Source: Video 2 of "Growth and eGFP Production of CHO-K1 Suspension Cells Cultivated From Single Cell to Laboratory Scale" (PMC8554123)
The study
The authors culture suspension-adapted CHO-K1 cells in a microfluidic single-cell device, shake flasks and a stirred tank bioreactor, and compare growth, cell diameter and eGFP production.

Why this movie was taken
To follow individual producing cells over time, which flow cytometry of flask and bioreactor samples cannot do. The cells come from a heterogeneous pool with randomly integrated eGFP under the HSPA5 promoter, filmed without puromycin selection. One panel shows a PDMS-glass cultivation chamber (8 µm high), perfused with a 1:1 mix of fresh and conditioned medium at 37°C and 5% CO2. Grey is phase contrast; green is eGFP, the model product. 40× objective, one image every 20 min. A title card comes first; the printed clock (read as h:min, which fits the interval) ends at 79:40. Scale bar 50 µm. The display scaling of the green overlay is not stated.

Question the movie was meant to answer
How do division timing and eGFP fluorescence of individual cells and their descendants behave over time, and how alike are related cells?

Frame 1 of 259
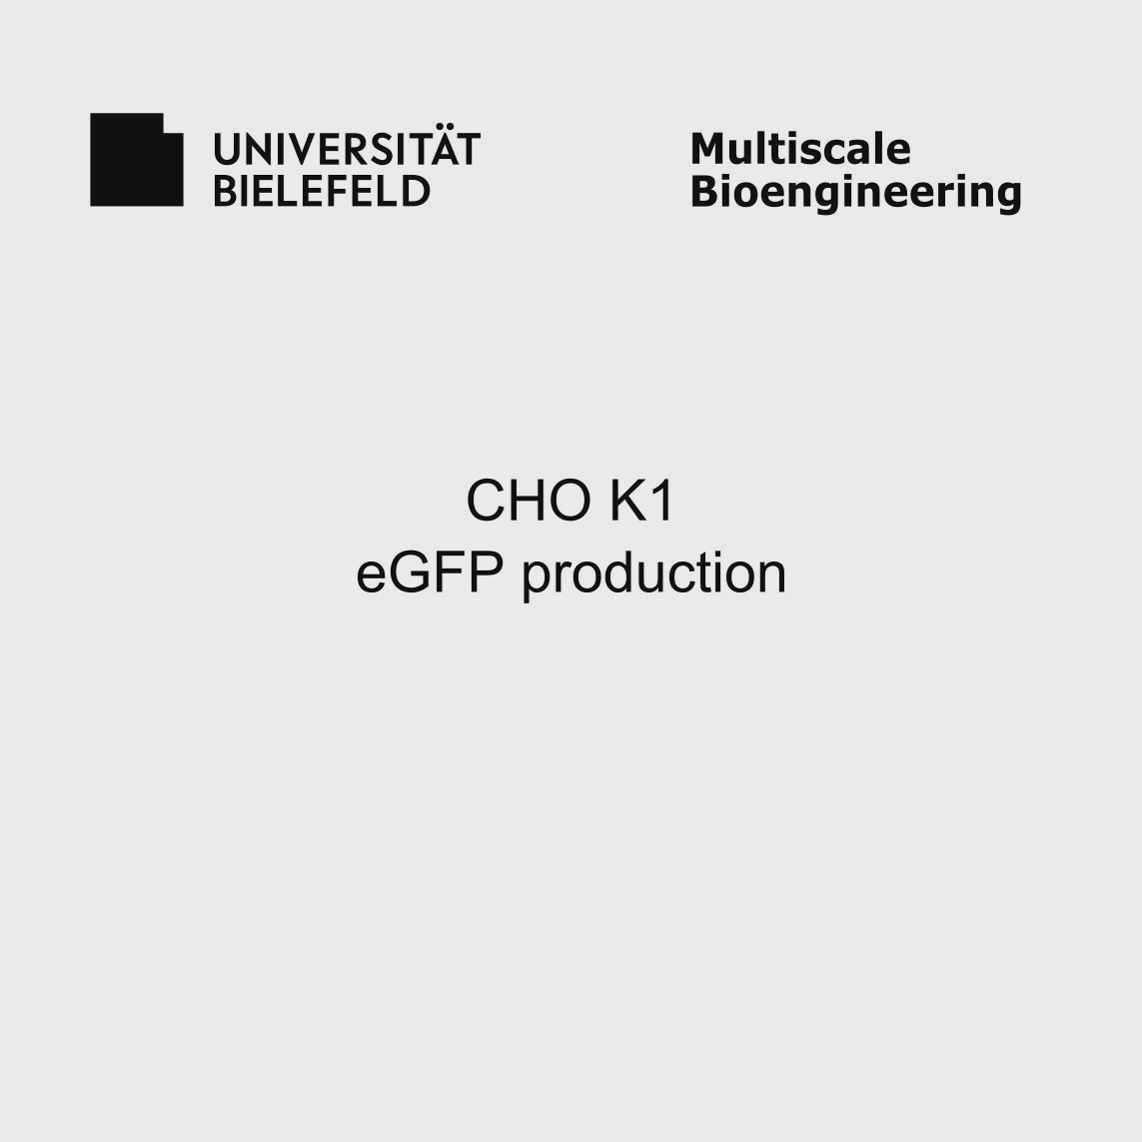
The system is a small founder population of suspension-adapted CHO-K1 cells, the hamster ovary line widely used to make therapeutic proteins. Each producing cell carries eGFP driven by the HSPA5 promoter. HSPA5 encodes BiP, an endoplasmic reticulum chaperone, and in other work this promoter is strongly active and rises further under ER stress. Because the transgene integrated at random, cells in the pool probably differ in copy number and surrounding chromatin, and without puromycin nothing removes low or silent producers. A cell's eGFP level reflects synthesis and maturation set against degradation and dilution by growth. The protein is long-lived, so at division each daughter should inherit roughly half the pool at a similar concentration, making sisters alike at first even if their later expression diverges.

The 8 µm chamber is lower than a typical rounded CHO cell's diameter, so cells are probably flattened somewhat and held in one layer, where lineages can be followed. Perfusion renews nutrients, while conditioned medium supplies secreted factors that isolated cells may need. The movie will test how closely relatives match in division timing and fluorescence.

This frame is only the title card, so it shows no cells, and their starting number, health and eGFP level remain unknown.

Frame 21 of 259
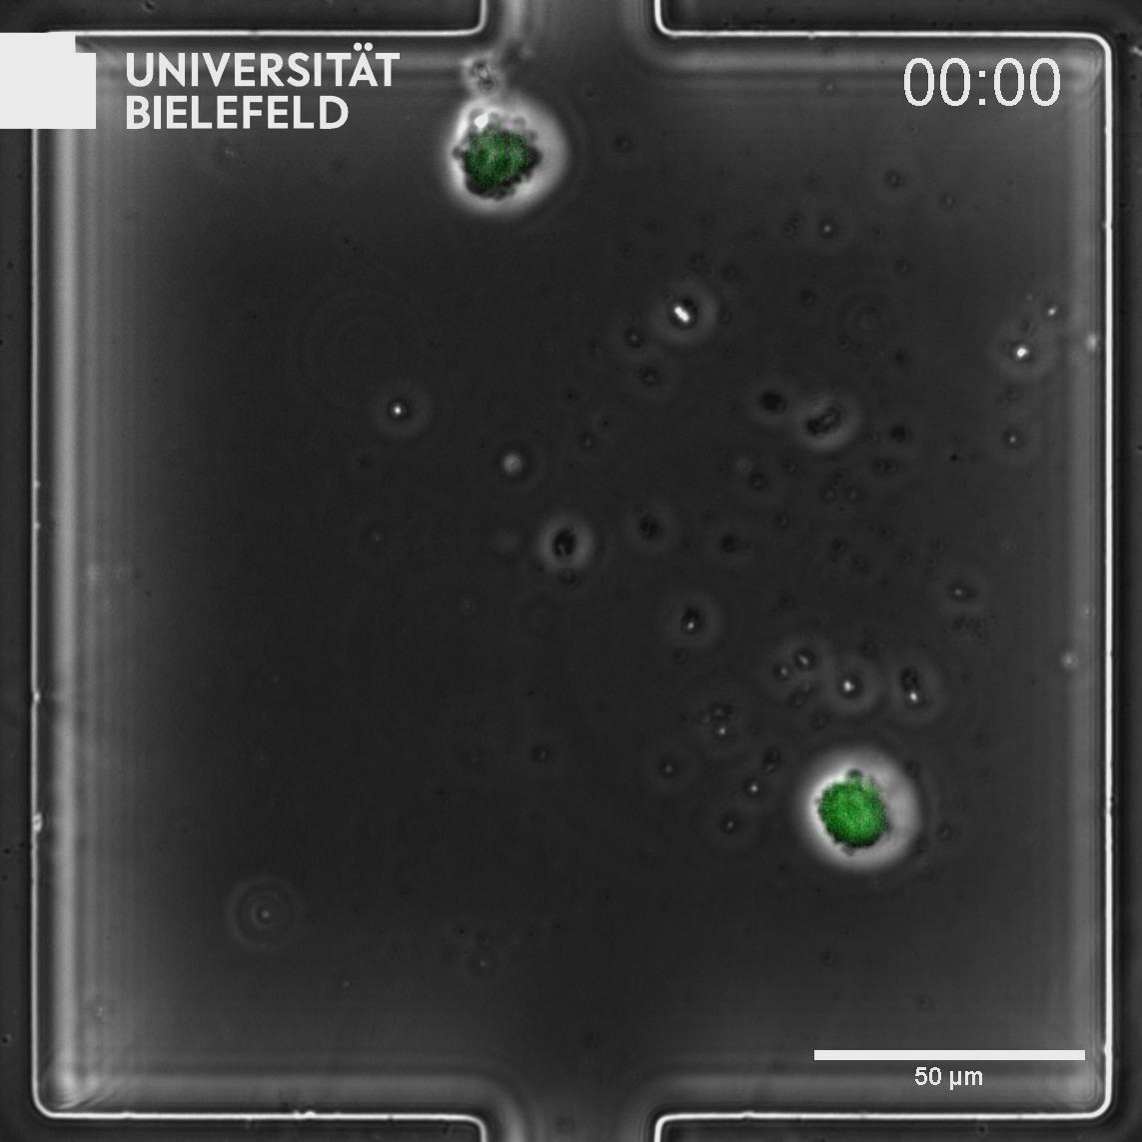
Two separate CHO cells found the culture at clock zero, and both already contain eGFP, so the HSPA5-driven transgene was active before filming began. The founder by the chamber's inlet or outlet opening is clearly dimmer than the other, although it is slightly larger (roughly 15 against 13 µm across). Dilution in a larger cell might explain part of this gap. Different integration sites or copy numbers, or different recent expression, are also plausible, and one image cannot separate them.

Both cells are rounded and unspread, as expected of a suspension-adapted line. Their edges carry small knobs, most obvious on the dimmer cell, which are probably membrane blebs. These can be harmless in suspension cells, but could also reflect stress from loading or confinement, so viability remains open. Neither cell shows a division furrow. With unrelated or distant ancestry possible, their descendants can be compared as two separate families if both divide.

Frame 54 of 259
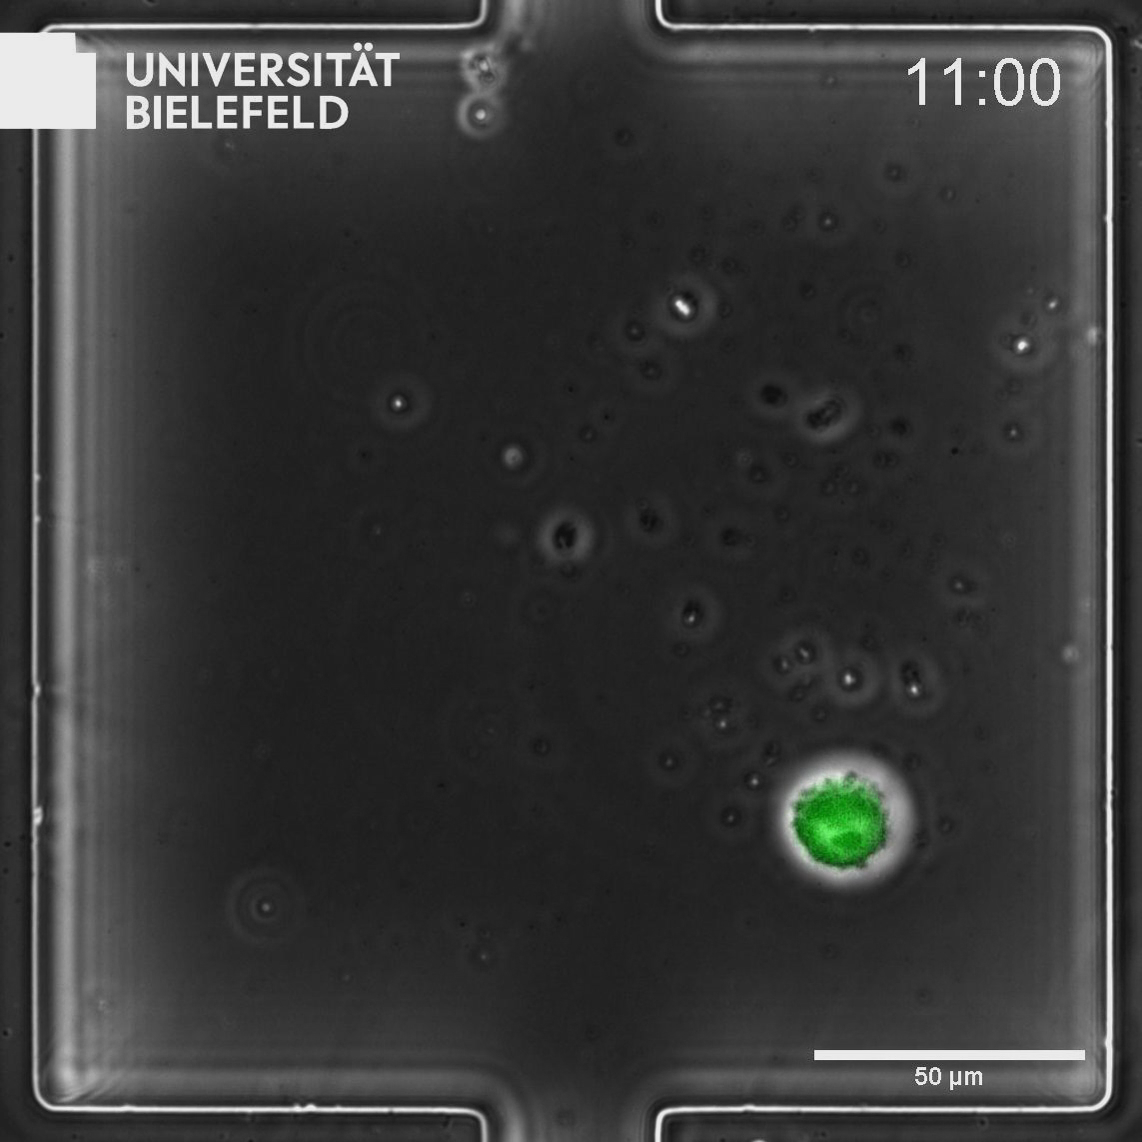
The brighter CHO cell is growing through interphase and making eGFP faster than growth dilutes it. Over 11 h it widens from about 13 to 17 µm, roughly a 1.7-fold gain in projected area or more, while its fluorescence also rises about 1.5-fold. Its total eGFP therefore probably increased substantially, although a thicker cell or altered display scaling could add to the apparent brightening. Continued HSPA5-driven transcription and the slow turnover of eGFP would explain the accumulation. Its growth despite persistent surface knobs argues that these blebs are not signs of imminent death.

The dimmer founder also grows and brightens about 1.5-fold by 8:20, so it was still growing and probably making eGFP. At nearly the other founder's width its signal is still only about half as strong, so dilution in a larger body cannot explain the gap; a different integration site or copy number is more likely. It bears larger blebs at 7:20, is partly inside the channel at 9:20 and gone by 10:20. In similar chambers suspension CHO cells wander randomly and are often lost through the entrance [PMC9995442], so it probably drifted out; death is not shown. Unless it returns, the chamber now follows one founder's lineage.

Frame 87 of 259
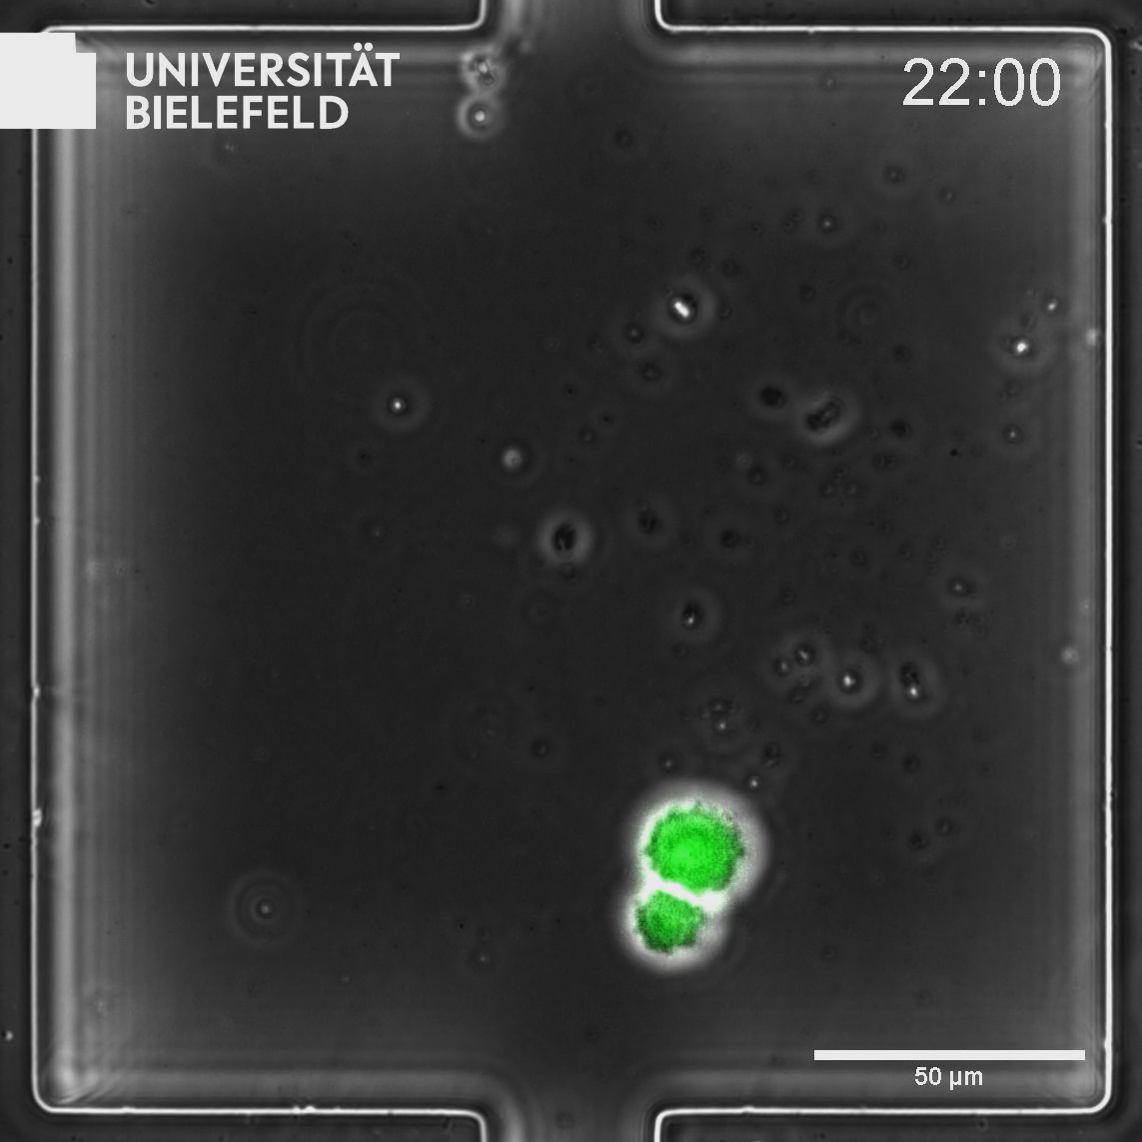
The brighter founder divides, and unequally, after growing and accumulating eGFP for at least 21 h. It still carries knobs at 20:40, is smooth, round and about 21 µm across at 21:00, and at 21:20 has stretched to about 24 by 18 µm, as expected when the anaphase spindle elongates. By 21:40 it has split, and knobs are back by 22:00. Its birth was not filmed, so this gives only a minimum cycle length.

One daughter is about 16 to 17 µm across and the other 11 to 12, roughly a twofold difference in projected area. An off-centre spindle or furrow could produce this; in other cells, confinement that hinders mitotic rounding misplaces spindles and makes division uneven [PMC6095894]. At 21:40 the larger daughter also has a deep one-sided notch that closes within 20 min, perhaps an unstable cortex or a furrow that failed.

The smaller daughter is about a quarter dimmer. Both probably inherited similar eGFP concentrations, and a thinner cell would emit less per area. Size asymmetry could, however, desynchronise their next divisions, because smaller daughters often need longer to grow.

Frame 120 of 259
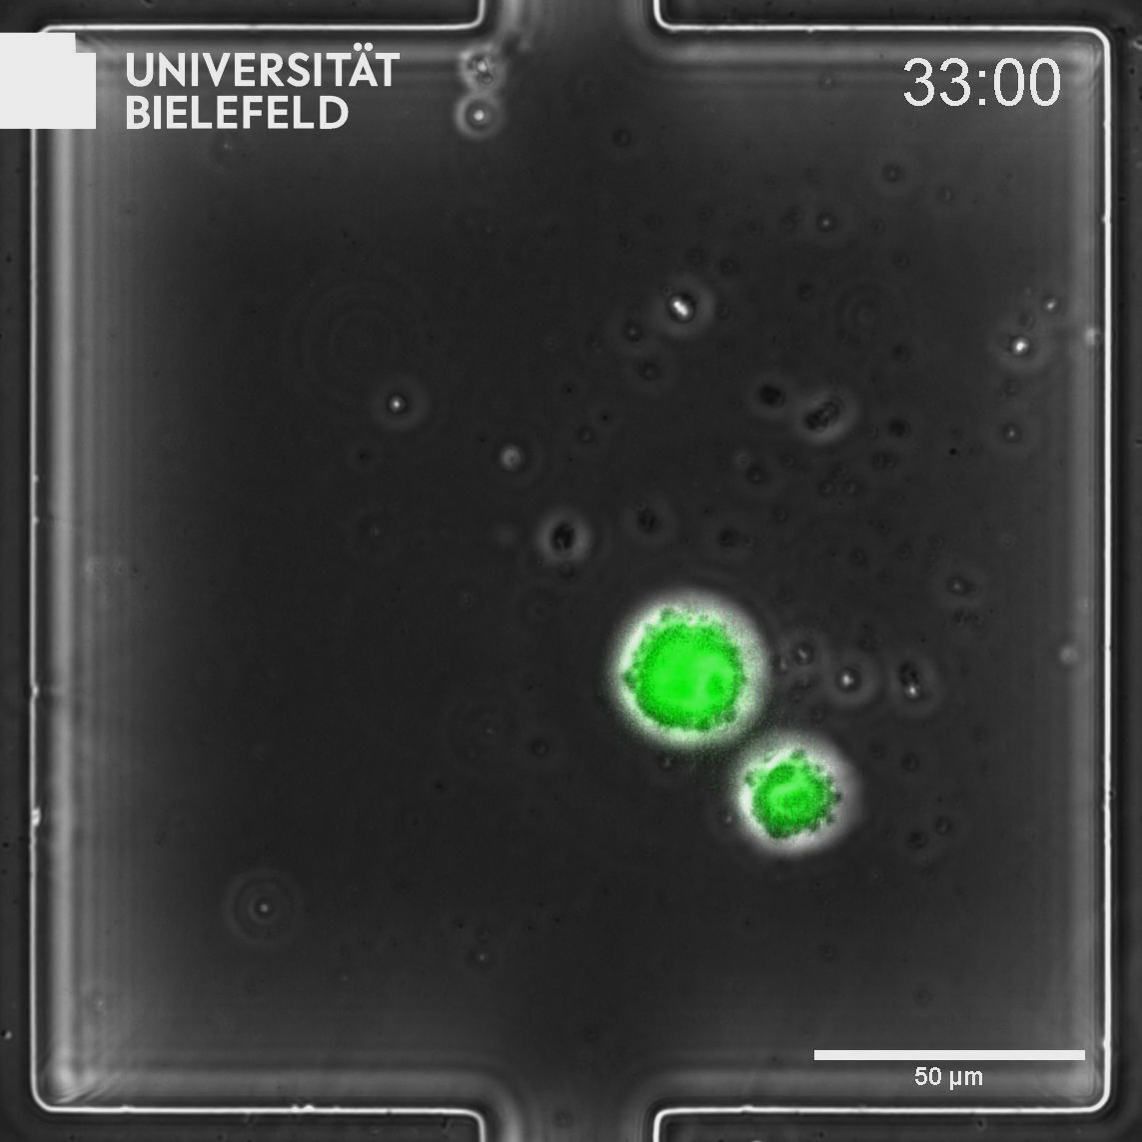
The two sisters are in interphase, growing and accumulating eGFP, and neither has divided 11 h after their birth. The larger widens from about 17 to 21 µm and the smaller from about 12 to 15 or 16 µm. Each gains at least half again its projected area, so the size gap inherited at division persists. The larger is now near the mother's pre-division size, and if size helps time division, it should divide first.

Over the interval both cells brighten, so eGFP synthesis probably outpaces dilution. The smaller first dims while it moves away, until about 27:20, then recovers but remains below its sister. Its thinner body could explain part of this, while a real expression difference is possible; near-saturation in the larger cell could hide the true gap.

The pair separates by about 25:00, touches again from about 30:00 to 31:20 and parts once more, so abscission is probably complete and adhesion weak. Blebs persist on both growing cells, further evidence that they are tolerated.

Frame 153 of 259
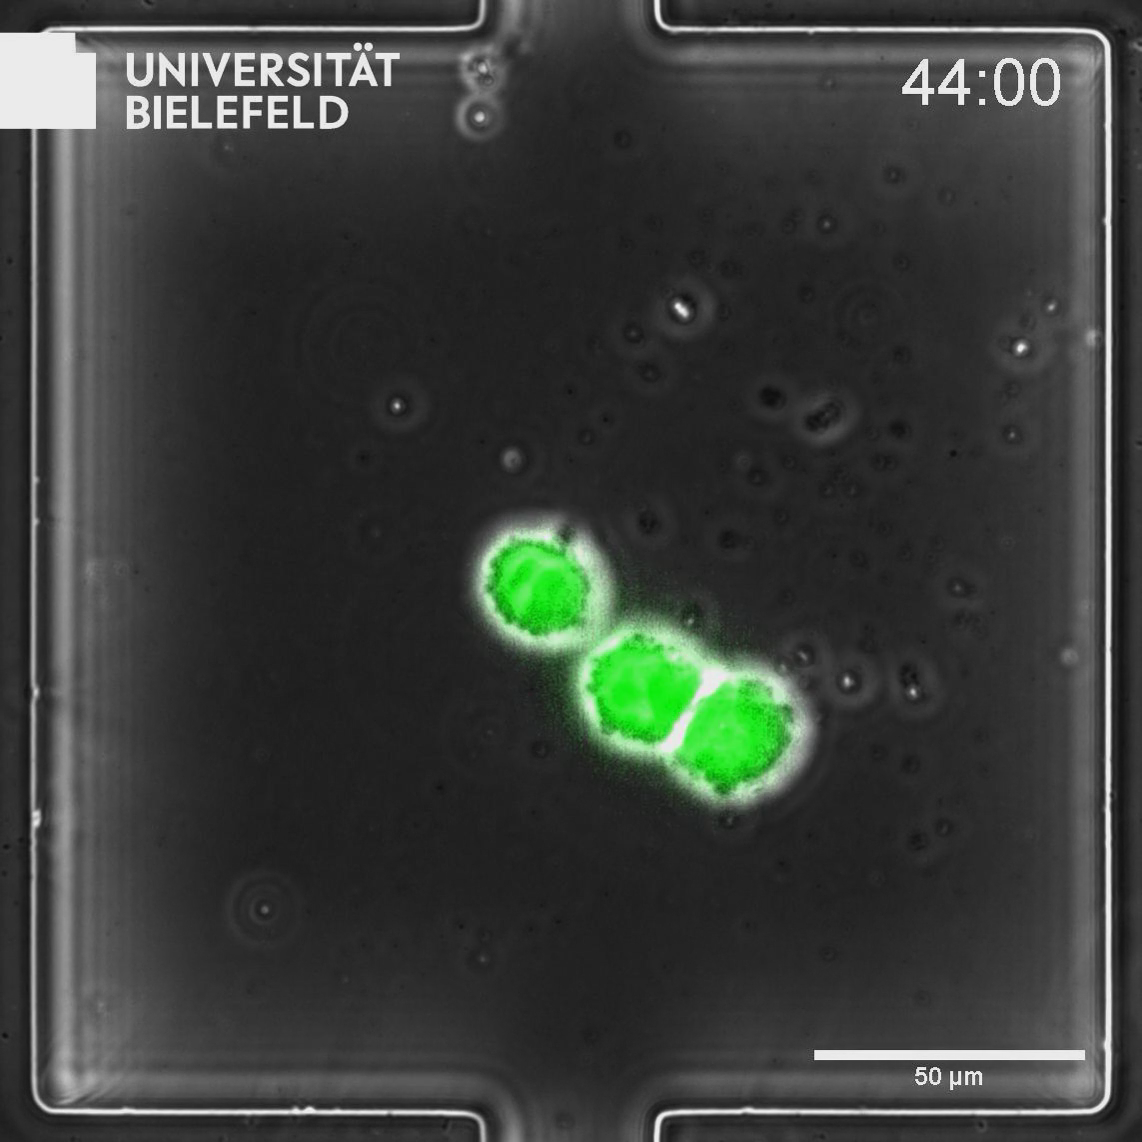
The larger sister divides first, as expected if size helps time division. It is knobbly at 33:20, smooth and about 22 µm across at 33:40 to 34:00, and two nearly equal, pressed-together cells of about 14 to 15 µm by 34:20. Its cycle lasted 12 h 40 min. Its smaller-born sister is still undivided more than 22 h after birth, so unequal partition has probably desynchronised these relatives, though one pair cannot exclude chance.

All three cells then grow, the new daughters reaching about 18 to 20 µm. The undivided sister goes from about 15 to 20 µm, near the size at which its mother and sister divided. The touching pair at 44:00 is not a new division: the undivided sister has come to lie against one of her nieces, while the other niece has separated.

The once-dimmer sister now nearly matches its relatives in eGFP fluorescence, arguing against a lasting loss of HSPA5-driven expression. Its earlier dimness probably reflected small size or a temporary lag, although near-saturation may hide remaining differences.

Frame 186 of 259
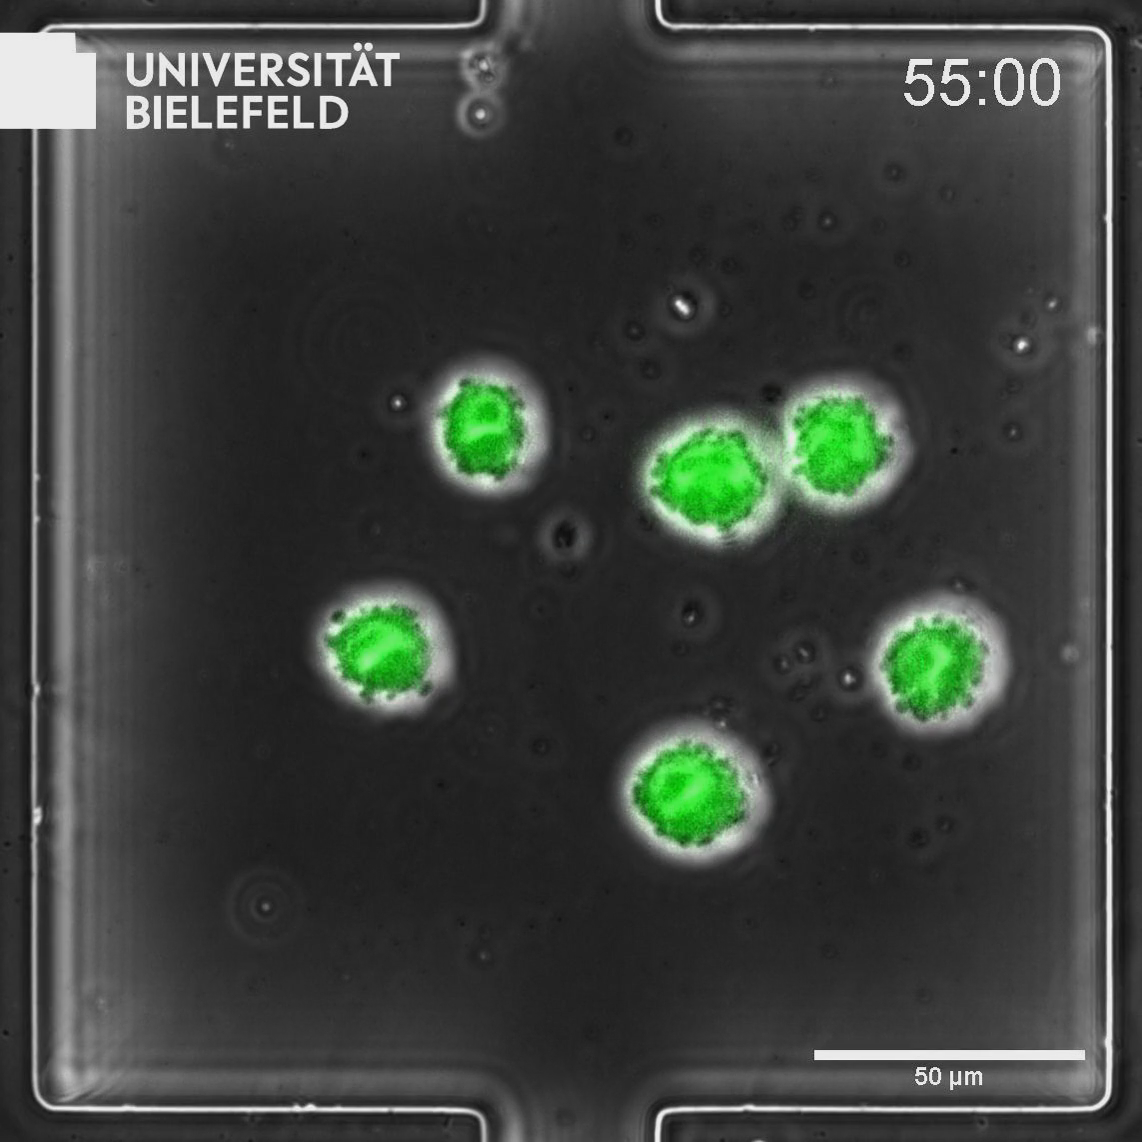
All three cells divide within about 4.5 h, giving six descendants. The smaller-born sister goes first, at 44:20, after 22 h 40 min. Her two nieces follow at 46:40 and 48:40, after only 12 h 20 min and 14 h 20 min. Her one long cycle has thus nearly matched two on the larger sister's side, so the unequal first division cost her branch about 10 h but no more than one division. She had reached about 20 µm, like her mother and sister before their divisions, which fits growth to a size threshold; in other mammalian cells a constant added volume is more usual and corrects unequal births only partly [PMC6095894], and a size-independent delay remains possible.

The newborns are about 14 to 16 µm across and each pair is fairly even, so partition is more symmetric than in the founder's division.

The six cells then scatter, keep their blebs and grow, most to about 17 to 20 µm. Their eGFP is similar, as expected from shared cytoplasm and continuing synthesis, with no sign of silencing. It looks slightly weaker than before division, perhaps because of thinner cells, dilution or less light from neighbours.

